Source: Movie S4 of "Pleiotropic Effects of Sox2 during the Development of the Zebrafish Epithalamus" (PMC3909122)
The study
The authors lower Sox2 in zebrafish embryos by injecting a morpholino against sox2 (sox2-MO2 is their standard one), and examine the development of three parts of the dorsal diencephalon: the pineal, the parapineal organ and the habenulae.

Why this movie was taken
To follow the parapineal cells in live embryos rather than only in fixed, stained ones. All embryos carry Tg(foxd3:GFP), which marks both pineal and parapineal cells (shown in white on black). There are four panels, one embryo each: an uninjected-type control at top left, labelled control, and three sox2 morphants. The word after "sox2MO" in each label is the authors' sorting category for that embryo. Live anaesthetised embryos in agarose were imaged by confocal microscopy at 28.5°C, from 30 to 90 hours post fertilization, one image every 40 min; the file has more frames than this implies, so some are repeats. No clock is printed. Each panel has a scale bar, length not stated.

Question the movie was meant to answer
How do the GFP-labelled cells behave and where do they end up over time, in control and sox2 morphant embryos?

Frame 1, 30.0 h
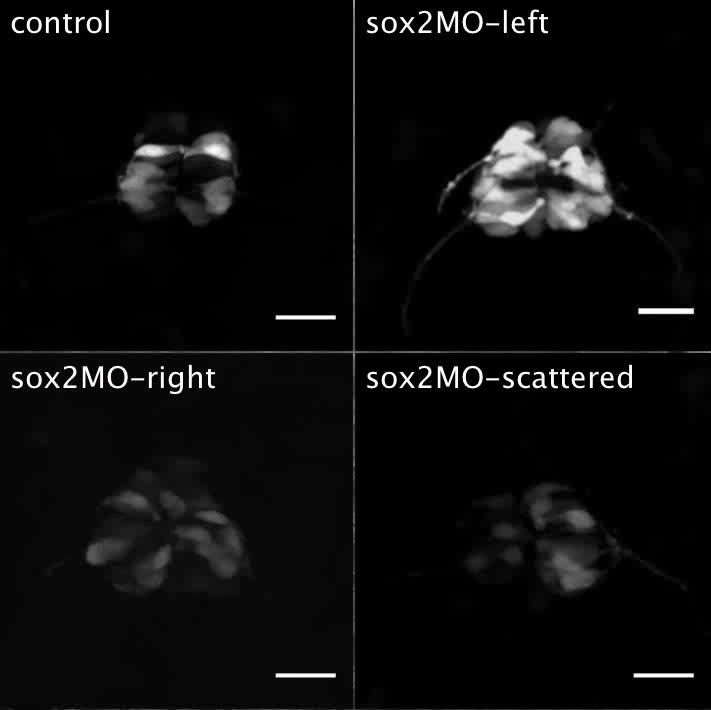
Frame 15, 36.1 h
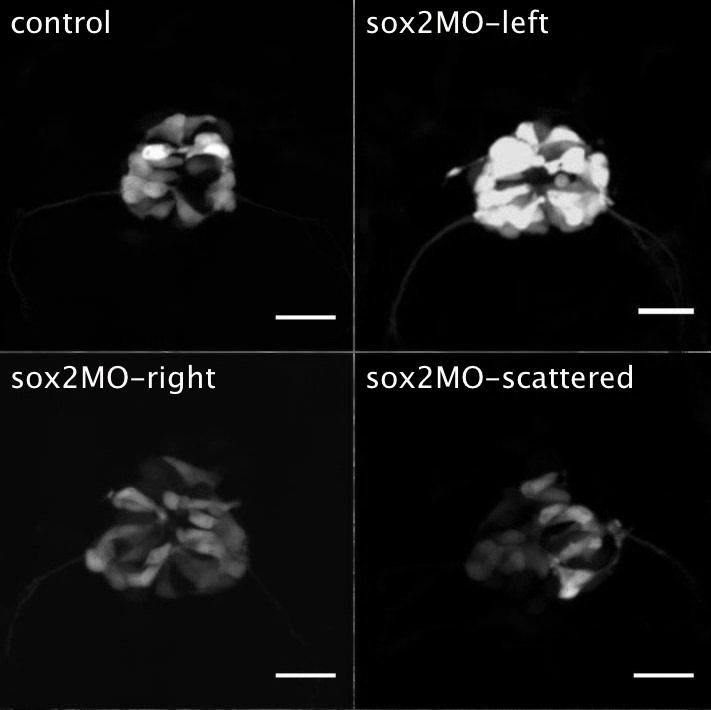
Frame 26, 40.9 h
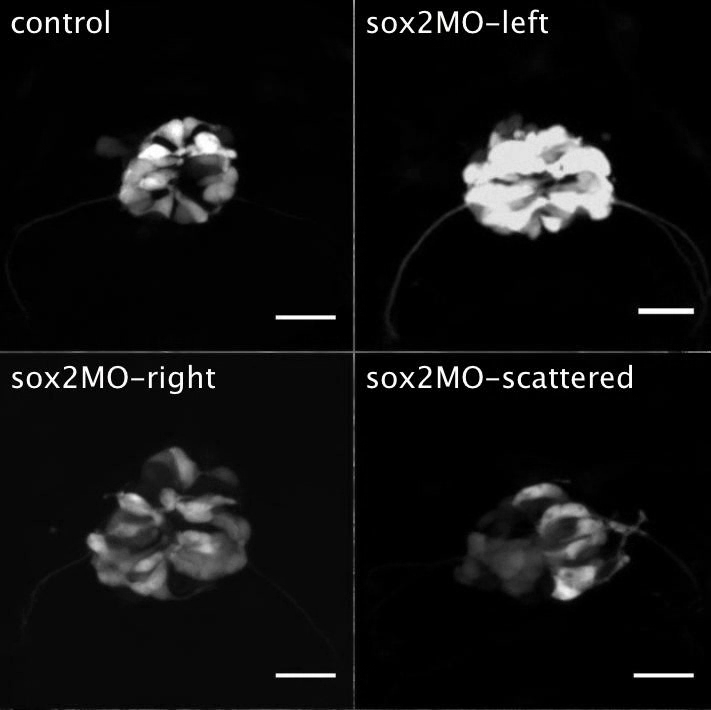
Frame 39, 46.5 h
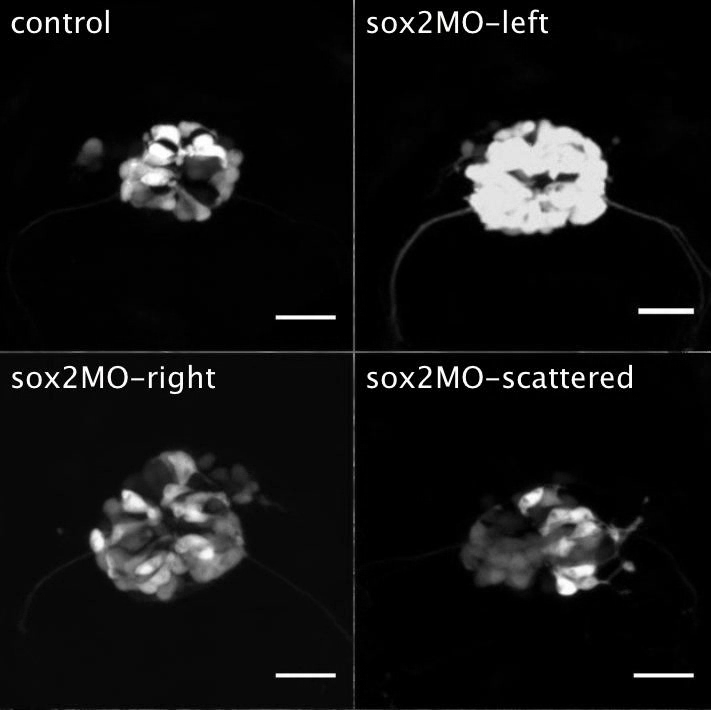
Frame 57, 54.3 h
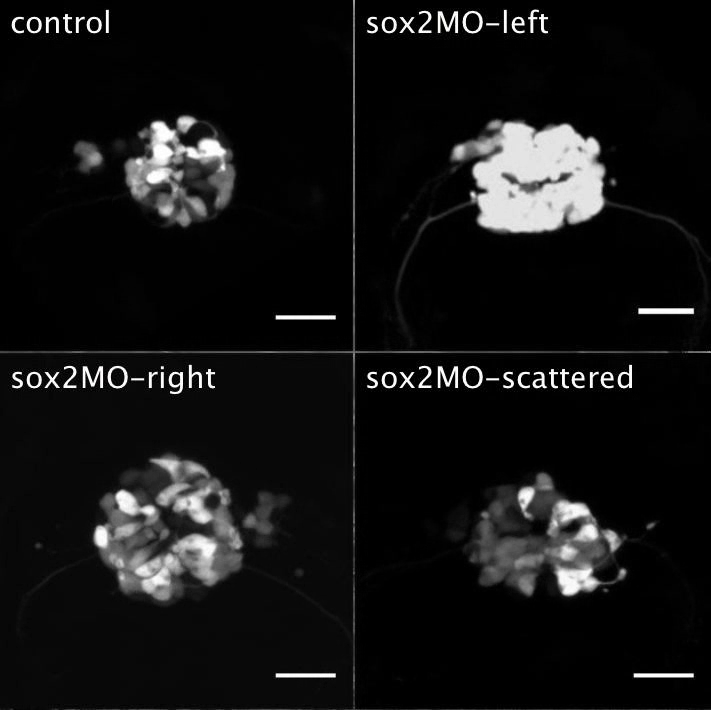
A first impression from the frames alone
The pineal complex is wider in all three morphants than in the control from the first image. Judged against each panel's own scale bar, the labelled complex at 30 h is roughly a quarter to a third wider in every morphant than in the control, before any parapineal cell separates. The control later becomes narrow and long along the head-tail axis, while the morphants stay broad. This comparison does not depend on brightness. Inference: lowered Sox2, a factor known elsewhere to hold back neurogenesis, may produce more foxd3-positive pineal cells or slow midline convergence. An enlarged source tissue could itself disturb how the parapineal leaves. It assumes equal scale bars, and tilt, stage differences or stronger GFP in sox2MO-left could contribute; each panel is one embryo.

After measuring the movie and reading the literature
Sox2-depleted embryos show a broader pineal from the start
In this movie the glowing pineal complex of three fish embryos with lowered Sox2 is about a quarter to a third wider than in the single control from the first image, which fits the extra pineal nerve cells the authors already counted and is not a separate discovery.

The pineal complex forms from precursors on both sides that meet at the midline; the parapineal later leaves it. The first reader saw a broader labelled complex in every sox2 morphant from 30 h.

What could not be tested comes first. The movie has one control, cells cannot be counted in its projections, and the other movies contain no morphants. It can show a size difference between these four embryos, not its cause.

The early difference is real: 3 of 3 morphants are wider than the one control. In units of each panel's own bar, which is 55 px rather than 59 in sox2MO-left, the control measures 2.14 at 30-33 h and the morphants 2.76, 2.78 and 2.66. Two of the wider embryos are dimmer than the control, so bloom is not the cause, but higher thresholds break up dim panels in the first hours, so the comparison is not brightness-free. The complexes are also longer at 30 h, which argues against tilt alone. A measure resistant to migrating parapineal cells, the median row width, stays larger in 47, 47 and 44 of 47 sampled frames. The posterior width, however, equals the control's at the end.

The later claim must be narrowed. The control goes from round to long and narrow (width/length 1.09 to 0.77), but sox2MO-right does the same (1.27 to 0.88) and the scattered embryo moves that way. Only 1 of 3, sox2MO-left, clearly stays broad.

The likeliest cause, inferred, is already in the source paper: Isl1 neurons rise from 40 to 60 at 28 hpf and photoreceptors nearly double, the early flh domain is broader and fuses late, called an enlarged anlage, and pax6b is broader at 48 hpf. Both ideas of the first reader, more cells and slow convergence, are in print there. Simple packing predicts only about half of the width excess.

Several things count against pressing width. In five published Isl1 pairs judged by eye, morphants are wider in 2 and equal or narrower in 3, though longer in 5; control widths span 2.0-2.9 bars, covering all three morphants here. The same foxd3:GFP line at 4 dpf shows no striking size difference, and flh is called unchanged at 28 hpf.

That size disturbs parapineal exit is untested, and sox2MO-left, wide but left-sided, is a counterexample. The authors propose tbx2b, fgf8a and Nodal. Squint mutants have a similar wide anlage from failed convergence.

Verdict: a real size difference among four embryos, over-read later, expected from the source paper. Low interest.

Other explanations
1. Embryo-to-embryo and mounting variation, about 25% as main cause. For: one control; published control widths span 2.0-2.9 bars by eye, covering all three morphants here. Against: 3 of 3 morphants exceed the control, in both axes at 30 h. 
2. Delayed midline convergence or general delay, about 20% as a contributor. For: the paper reports delayed fusion of flh domains. Against: flh reported normal from 16 hpf; control width is nearly constant from 30 to 60 h (2.1 to 1.9), so a few hours of delay within the filmed window does not give 2.7; convergence delay alone would not raise Isl1 counts. Delay before 30 h is not tested. 
3. Brightness or bloom, under 10%. For: left is much brighter. Against: right and scattered are dimmer than control and still wider; left is 2.60 at 15% of its own bright level. 
4. Scale error, about 5%. Left bar 55 px not 59; correcting it makes left wider. Ruler excludes a large common error only roughly. 
5. Tilt or roll, about 10%: pitch changes length more than width; roll could widen the skewed scattered embryo. Not testable in projections.

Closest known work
Nearest: PMC3909122 (the source; opened): same gene, line and stage range; reports more pineal neurons, an early broader anlage, delayed fusion and a broader pax6b domain at 48 hpf. What is left as new is only the live foxd3:GFP width over time in 3 morphants and 1 control. PMC2214732 (opened, passages): squint mutants have laterally elongated or divided pineal anlagen persisting three days, followed with flh:eGFP; similar width defect, but failed convergence and another gene. PMC6733574 (opened, passages): Notch pathway inhibition raises parapineal cell number; no pineal width in the passages read. PMC4958332 (opened, no match for Sox2): abstract on Flh, Nr2e3, Tbx2b and parapineal number. PMC6677535 (opened, passages): sox1a mutants, parapineal forms normally.

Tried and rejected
Otsu and relative thresholds of 12% or more at 30 h (fragment control and dim panels). Fixed thresholds of 12 or more at 30 h. Late full widths with a small opening (absorb parapineal cells), replaced by a larger opening and by median-row and posterior-row widths. Cell-size ruler by blob scale and autocorrelation: noisy, sign depends on transform. Cell counting: not possible in saturated projections. Pixel measurement of published figures: files not available to the sandbox, so by-eye estimates only.

